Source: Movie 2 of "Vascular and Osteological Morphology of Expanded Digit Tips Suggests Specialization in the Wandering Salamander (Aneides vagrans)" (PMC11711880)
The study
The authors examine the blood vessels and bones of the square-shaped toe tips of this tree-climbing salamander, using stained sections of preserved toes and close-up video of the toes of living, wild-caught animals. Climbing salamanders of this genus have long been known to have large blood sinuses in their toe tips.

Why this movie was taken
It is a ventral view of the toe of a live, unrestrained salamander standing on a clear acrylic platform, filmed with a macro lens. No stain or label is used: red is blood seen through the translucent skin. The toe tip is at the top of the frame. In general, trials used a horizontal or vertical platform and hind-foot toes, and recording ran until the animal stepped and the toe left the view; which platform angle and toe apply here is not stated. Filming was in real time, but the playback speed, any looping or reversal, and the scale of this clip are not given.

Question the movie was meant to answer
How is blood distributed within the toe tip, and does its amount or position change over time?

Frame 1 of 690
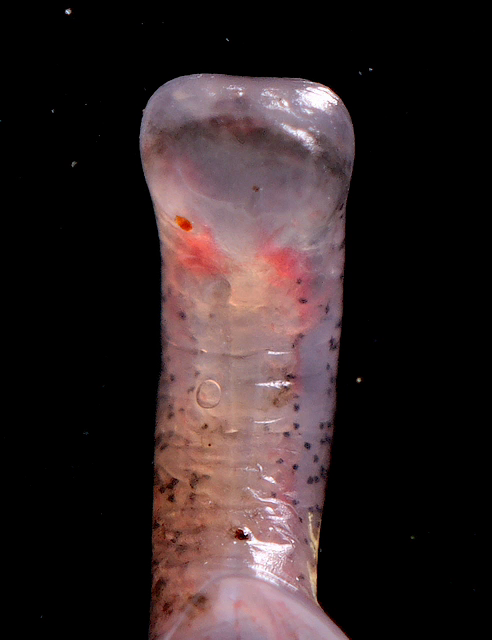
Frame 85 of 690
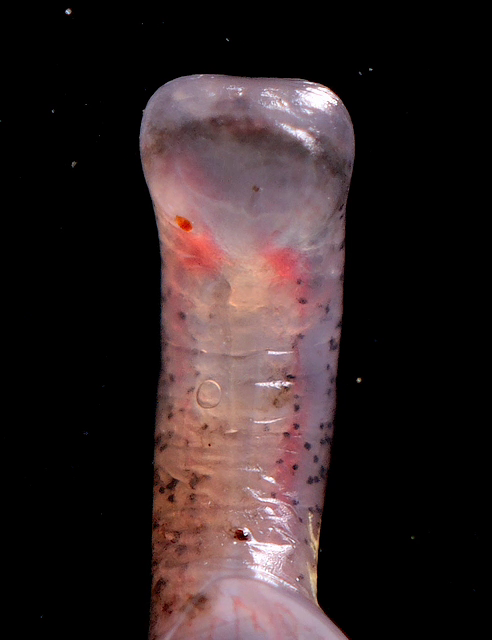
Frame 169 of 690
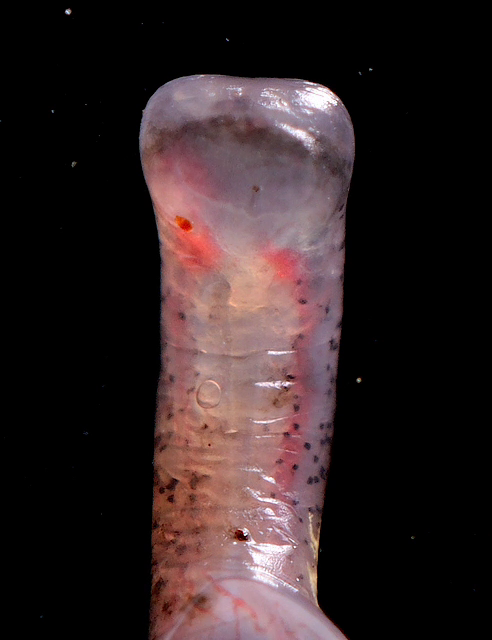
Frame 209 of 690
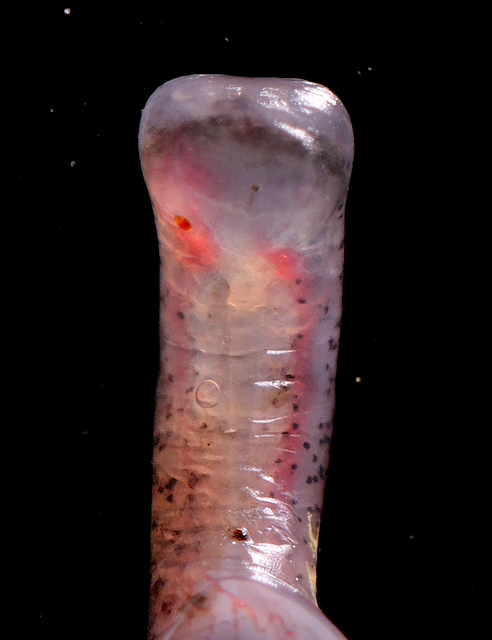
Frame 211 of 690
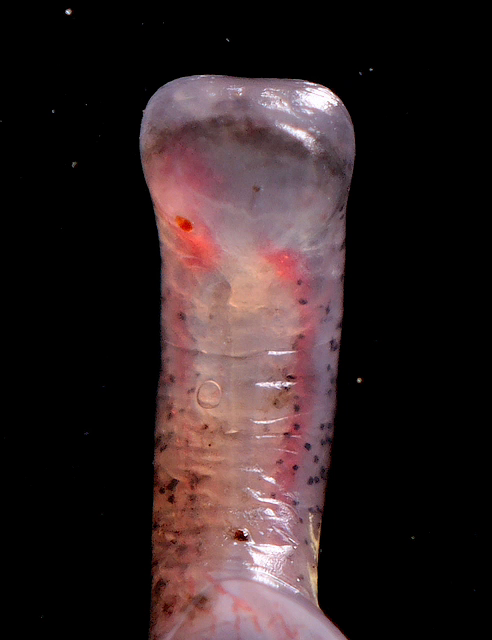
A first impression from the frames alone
The pad slowly fills with blood before any visible movement, levels off, and only then does the step begin. Seen: the pad goes from nearly pale at frame 1 to two broad blushes by 509-593. Filling starts before 85, long before the first small tug near 353. The rise flattens near 577-593, and the strong pull begins shortly after, near 597. Inference: passive squeezing by movement cannot have started the filling. The order would fit preparation of the pad for release, recovery of perfusion after earlier compression, or slow unloading of the toe. One step cannot separate these, and neither elapsed time nor playback speed is known.

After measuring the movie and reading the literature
Salamander toe reddens before the foot moves
In one clip of one salamander toe, half of the toe pad fills with blood while the foot is almost still, but the other half gains most of its blood only after small backward tugs have begun, so filling does not simply finish before the step starts.

A climbing salamander's toe tip holds a two-chambered blood sinus. The first reader saw the planted pad fill, level off, and only then step. In this one toe and one stance, the early part is right for one of the two chambers, and the tidy order is not.

What could not be tested comes first: no load or contact area, no matched stance without a step, no repeat stance, no time scale. Cause is therefore open.

The left chamber reddens from frame 37-63 and has 78-80% of its gain by frame 349, before the first clear tug, in six of six measured regions. Over frames 1-201 the base moves only 0.3 to 1.1 px. The tip control and stage dust hold steady, and green light falls while red does not, as added blood would give.

The right chamber differs. It starts at frame 207-221 and has only 27-33% of its gain by 415. By then the base has been drawn back about 5 px. Its peak, at 581-585, falls while the toe is sliding forward again, so the plateau is not a quiet pause before a step. In the final pull both chambers pale and the proximal toe reddens.

Right filling speeds up near the tug at 417-425, but it did not at the earlier tug near 353, and it had slowed at 317-329 with no tug. A mechanical trigger is possible, not shown. On the right side a red front moves towards the tip over the middle of the shaft, but below that stretch the order reverses, so it appears mid-shaft and entry from the foot is not shown. The left side has no such front.

Neither other movie repeats the full order. Movie 1 fills and levels with no step shown, and its sinus slightly leads its vessel. Movie 3 steps without net prior filling but starts red and is saturated.

The best account (about 55%) is refilling of a partly emptied digit, later redistributed by posture or load. Slow unloading, warming and active preparation all remain.

The paper already reports the core: redness rises over the last 10 s in toes selected as motionless, and it proposes a detachment role. All its figures were viewed; none plots this time course. What is left is timing in a single clip. Its use is a caution: 'before toe-off' is not 'before movement'.

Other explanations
1. Active filling to prepare release (authors' hypothesis), ~15%. For: redness rises 10 s to 1 s to 0 s before toe-off on average. Against: trials aligned on toe-off without no-step controls; Movie 1 fills with no step shown; pad pales during the pull.
2. Gradual unloading as the trigger of refilling (a version of the main explanation; not separable without force). For: creep of 0.3-2.7 px accompanies early filling; abstract links filling to variable substrate pressure. Against: tip outline and width unchanged to 201; right filling slows at 317-329 and does not quicken at the 353 tug.
3. Warming or general rise in perfusion, ~15%. For: digit-wide reddening in Movies 1 and 2; paper notes a warm-up period. Against: chambers start ~150 frames apart.
4. Wringing by movement began the filling, ~5%. Against: left onset 37-63 before resolvable motion. May still explain part of the late right filling.
5. Right chamber takes overflow once the left is full, ~5% as main cause of the late phase. For: left peaks ~449. Against: right speeds up at 413-445, in most regions before the left break at 441-447.
6. Lighting, drift, white balance or edit, <3%. Reversed clip ~2%.

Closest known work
Nearest: PMC11711880 (opened, source). Same species and movie; redness rises before toe-off in toes selected as motionless, with a detachment hypothesis. Left as new: only single-clip timing details (left before right chamber; most right filling after movement starts; paling in the final pull; a partial shaft front).
PMC6107968 (opened by keyword): tree-frog review; pad blood vessels might allow control of curvature and stiffness. Different animal, no filling trace seen.
PMC13286359 (opened by keyword): Aneides climbing; cites the source paper on toe-pad compliance, no blood measurement in passages read.
PMC11019310 (opened by keyword): human foot sole, blood influx after unloading; same kind of physiology, controlled load.
Not opened: Krogh 1922, Russell 1981, Raygoza & Staub 2025 (cited).

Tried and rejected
A foot-to-tip filling front: narrowed after a check, since onset order reverses below 65 px and is weak beyond 180 px; 2 of 16 off-centre tests fell below 0.7. Tug-triggered switching: weakened, 1 of 2 early tugs. Left-side front: none. Heartbeat search: no clear peak. Fixed regions after 597: invalid, replaced by tracking. Tip brightness as load: glare. Base-spot creep (1.1 px) and flow (~0.3 px) disagree, so a range is given. Movie 3 is mostly saturated. Frame rate not available, so no seconds for Movie 2.

